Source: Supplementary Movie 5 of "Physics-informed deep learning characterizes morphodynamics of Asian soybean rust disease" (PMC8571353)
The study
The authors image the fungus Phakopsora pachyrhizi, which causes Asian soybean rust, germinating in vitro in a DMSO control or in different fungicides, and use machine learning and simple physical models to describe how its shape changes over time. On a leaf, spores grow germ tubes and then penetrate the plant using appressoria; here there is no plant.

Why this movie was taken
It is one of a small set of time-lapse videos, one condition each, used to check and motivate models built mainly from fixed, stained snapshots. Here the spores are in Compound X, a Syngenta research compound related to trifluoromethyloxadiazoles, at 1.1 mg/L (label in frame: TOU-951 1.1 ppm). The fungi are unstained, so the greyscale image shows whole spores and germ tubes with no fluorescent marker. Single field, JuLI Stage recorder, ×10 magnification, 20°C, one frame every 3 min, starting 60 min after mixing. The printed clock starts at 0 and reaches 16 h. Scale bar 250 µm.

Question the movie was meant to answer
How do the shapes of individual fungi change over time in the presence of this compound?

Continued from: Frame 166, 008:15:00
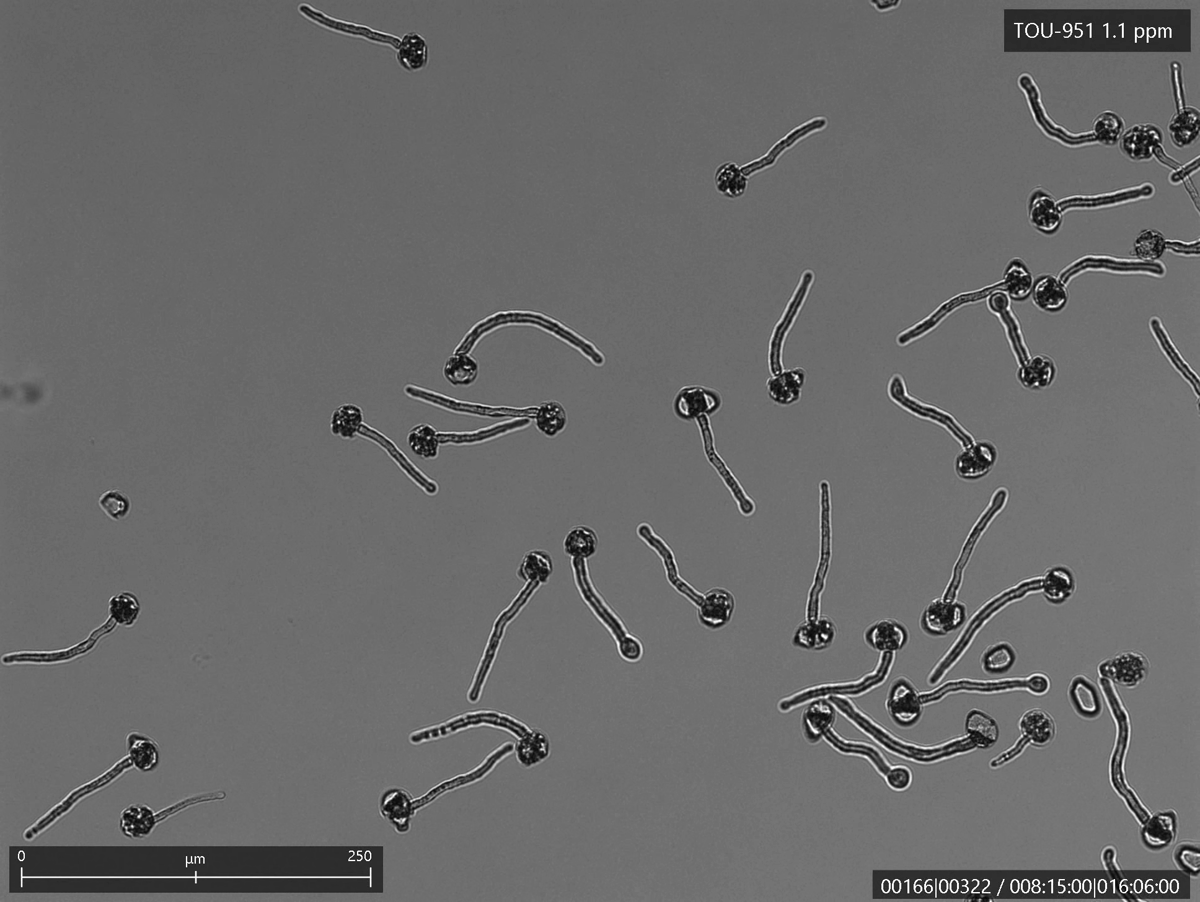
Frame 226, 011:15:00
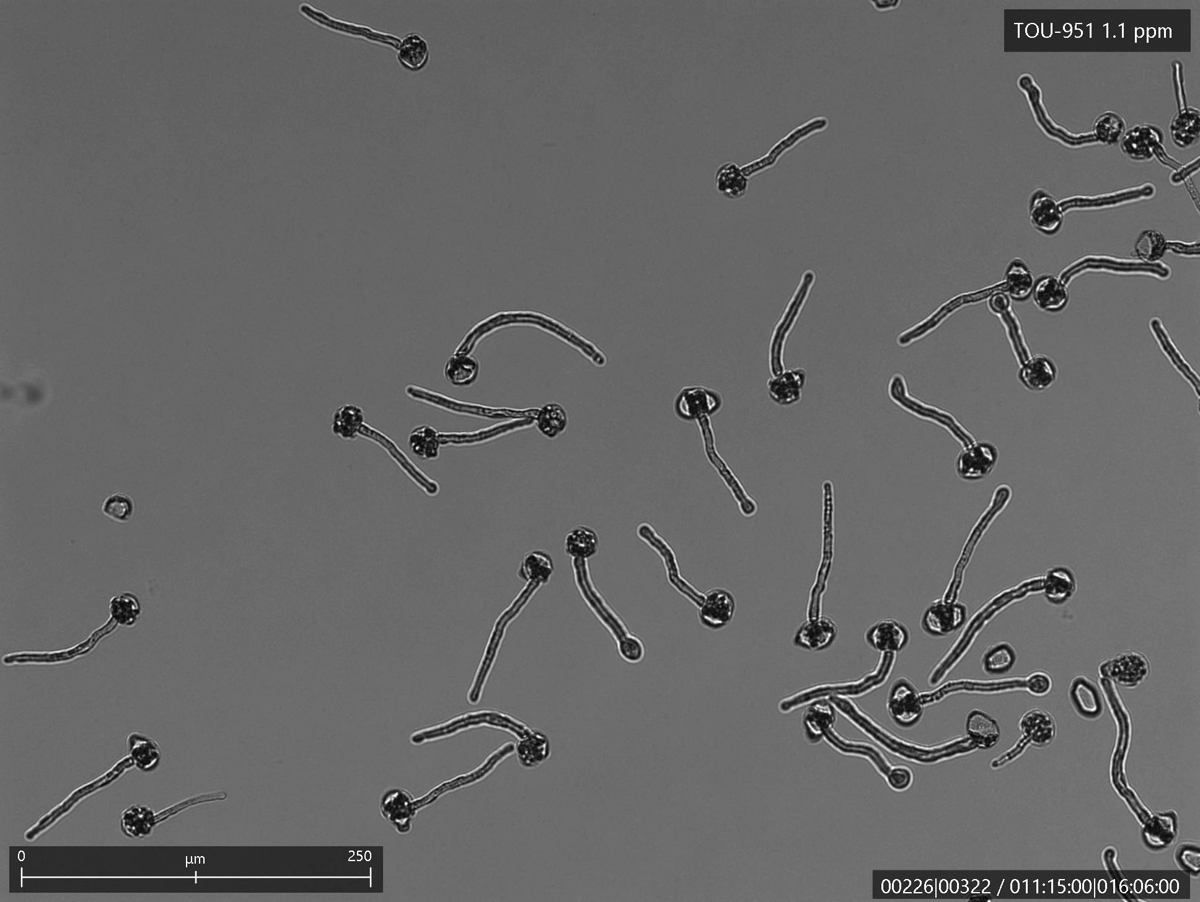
The germlings remain arrested, and the main changes are now inside the cells. Nearly all tips and established bulbs hold their size and position over three hours. At most, one or two tips in the upper crowded group advance a few micrometres or round into a small knob, so residual wall expansion is almost spent.

One spore in that group now holds a large, clear, angular compartment, with its dark granular contents pushed into a crescent on the side nearest the tube. The spore with the long curved tube in the lower group has also cleared further and keeps only a dense band beside its tube. Since their tubes did not lengthen to match, the contents are more likely vacuolating or breaking down than fuelling growth, though some may have moved into the existing tube.

The curved tube with alternating plugs has lost its bands, which fits vacuoles or fluid pockets better than septate compartments, and a longer clear gap now lies nearer its spore. Cytoplasm may have redistributed, or membranes may have failed and let the contents mix; without resumed growth, this is not evidence of recovery. The very short tube remains segmented, and another tube is now finely beaded toward its tip, probably new vacuoles.

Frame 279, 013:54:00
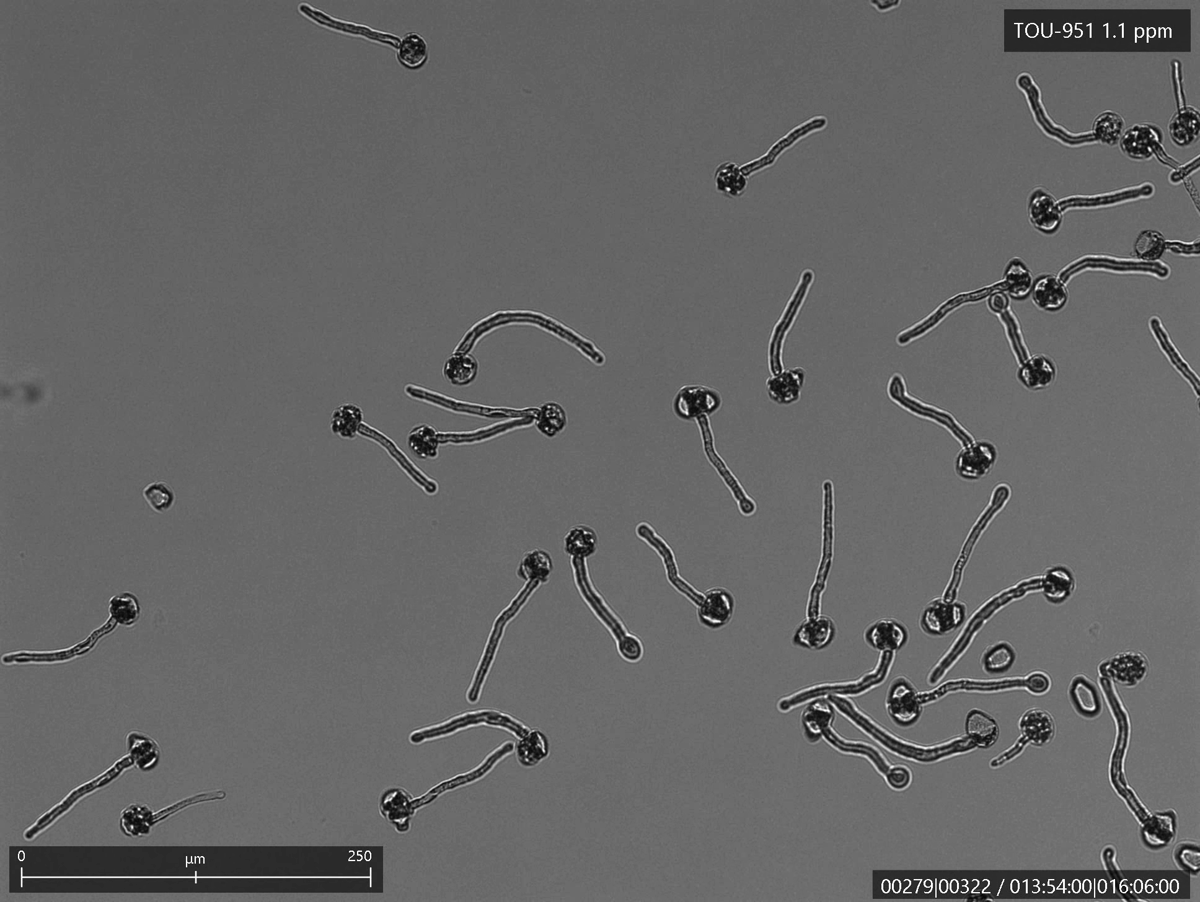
The germlings remain arrested: no tip measurably advances in more than two and a half hours, and no bulb clearly enlarges or appears. Residual wall expansion is now too small to measure reliably, and none of the swollen tips has developed into a recognisable appressorium.

Slow rearrangement continues inside some tubes. The curved tube that lost its bands keeps elongated clear gaps nearer its spore, and a tube in the group above it has a similar gap near its spore. Both have held for hours, so they are probably long-lived vacuoles that shift or merge, not breaks in the cytoplasm. The fine beading in the straight tube has become fainter, and the short tube stays segmented. The two clearest spores, one in each crowded group, remain clear, with dense contents still held on the tube side, so they neither refill nor lose much more. Whether these cells are alive cannot be told without a viability stain.

One tubeless, empty-looking body has drifted about 30 µm while germlings held position, consistent with their being attached.

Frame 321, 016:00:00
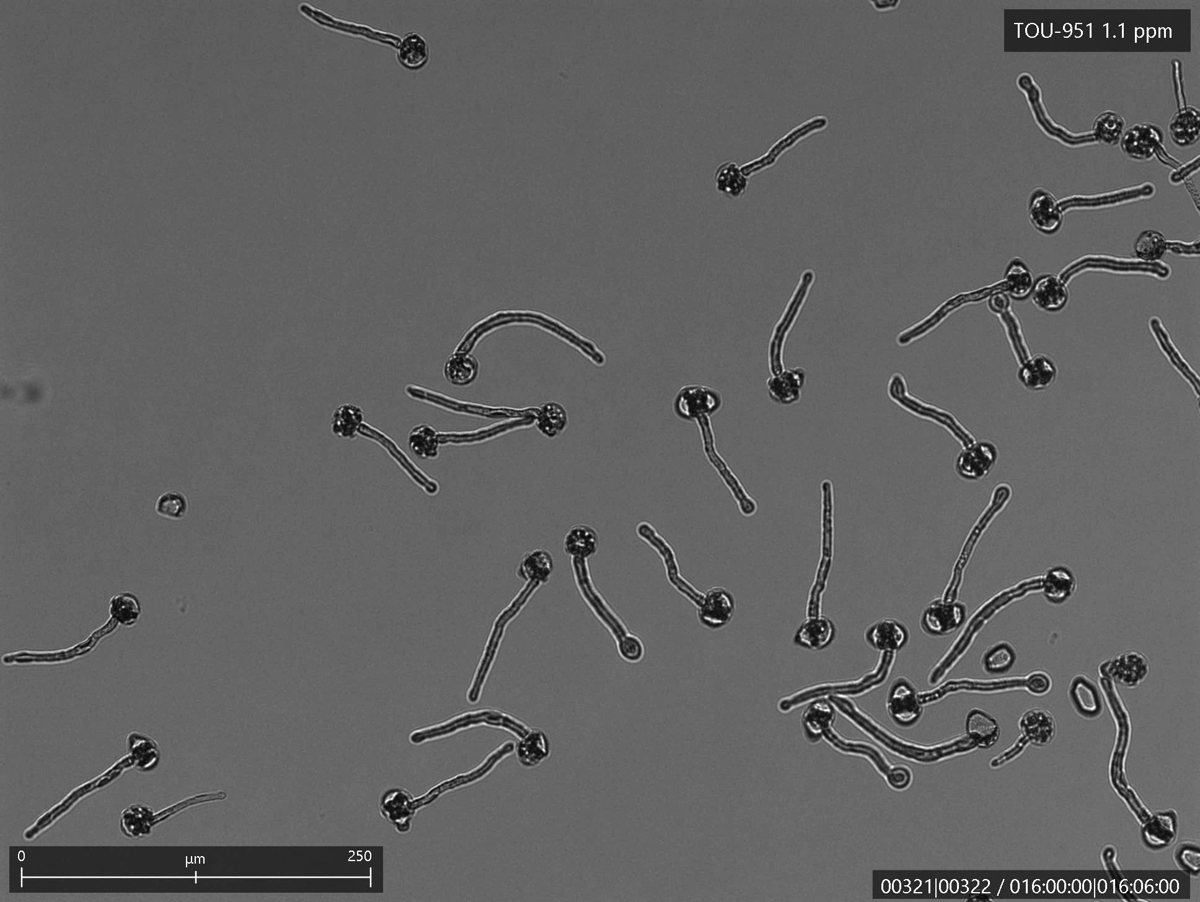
The germlings end the movie arrested. Over the last two hours no tip measurably advances, no new bulb forms and existing bulbs keep their size, so wall expansion appears finished. Tube outlines have not collapsed, so the walls still hold their shape, but that does not show the cells are alive.

The contents hardly change either. The short tube stays segmented and the curved tube with elongated gaps keeps them, which fits long-lived vacuoles. The two clear spores stay clear, while most others keep dense contents. The tubeless, empty-looking body drifts another 10 µm or so while the germlings hold position.

In sum, this dose permits germination and early polarised growth, then the tubes stop short, some with swollen tips but no recognisable appressorium. In the DMSO movie, also without a host, nearly all germlings end with a granule-filled appressorium behind which tube and spore are almost empty. Lack of a plant therefore does not explain the outcome, and the dense contents left in most spores argue against simple exhaustion. Compound X probably blocks something needed both to sustain growth and to complete the transfer of cytoplasm into an appressorium.

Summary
A *Phakopsora pachyrhizi* spore builds its germ tube from stored reserves: turgor and delivery of wall and membrane to the apex extend a tube of constant width. The movie begins 60 minutes after mixing, with most spores already bearing buds or short tubes. Tubes lengthen at about 0.6–0.8 µm per minute, holding nearly that pace until about 1:20, while unattached cells drift early on. They slow between roughly 1:30 and 1:50, and most are within a few micrometres of their 3:06 length by about 2 h. The median tube is then about 70 µm and the longest roughly 110 µm.

From then on, residual wall expansion mainly swells a minority of tips. The first knobs round up from about 2:15, and others follow hours later; the bulb in the kymograph expands from about 6 h and levels off by about 9 h. Meanwhile spore contents coarsen, a few spores clear, and some tubes develop clear gaps, probably vacuoles, of which some vanish and others persist. From about 11 to 16 h shape is essentially fixed. One spore shows no tube throughout, and no mature appressorium is recognisable.

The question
In Compound X, individual fungi change in three phases: a bud becomes a narrow tube, the tube stops early, and some tips then round into bulbs while the rest stay tube-shaped. Frames at 0:00 and 0:12 show the polarised phase, 3:06 the near-arrest, 11:15 the bulbs and clearing spores, and 16:00 the fixed end state.

The movie answers the descriptive question clearly for this dose and field, except for germination before recording. The DMSO movie supplies the contrast. Its tubes start at similar lengths, grow to a median near 110 µm, and from about 1:20 to 3:40 their tips round into appressoria, which fill with granular cytoplasm as tubes and spores empty. Normal elongation therefore also ends within hours and needs no host. What differs here is that tubes stop shorter, appressoria do not mature, and most cytoplasm stays in spore and tube. This is one field per condition, and shape says nothing about target or viability.

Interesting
1. Bulbs form slowly after elongation has nearly ceased, the first within about half an hour and others hours later. Each takes about two to three hours and ends at roughly 12–15 µm, whereas DMSO tips become appressoria of roughly 20 µm in under an hour. This could be loss of apical polarity or a stalled appressorium. I am confident of the timing from several tips, but not of the cause. Staining chitin, actin, nuclei and septa in both conditions would separate them.

2. Final form varies widely: one late starter stays about 30 µm long or less, several tips form bulbs, and most do not. This could reflect reserves, germination timing or uptake of compound. DMSO tubes also vary, from about 30 to 150 µm, so length differences alone need not come from the compound. Tracking start time, growth rate and final length per cell across doses would test it.

3. A few spores clear, two strikingly, between about 4 and 11 h, with the remaining dense contents held beside the tube, while neighbours with arrested tubes remain dense. DMSO spores clear within about an hour as appressoria form. Here it could be a slow, incomplete version of that transfer, vacuolation or breakdown. I am fairly sure of the clearing, unsure of the mechanism. Lipid, vacuole and viability dyes, then washout to test regrowth, would help.

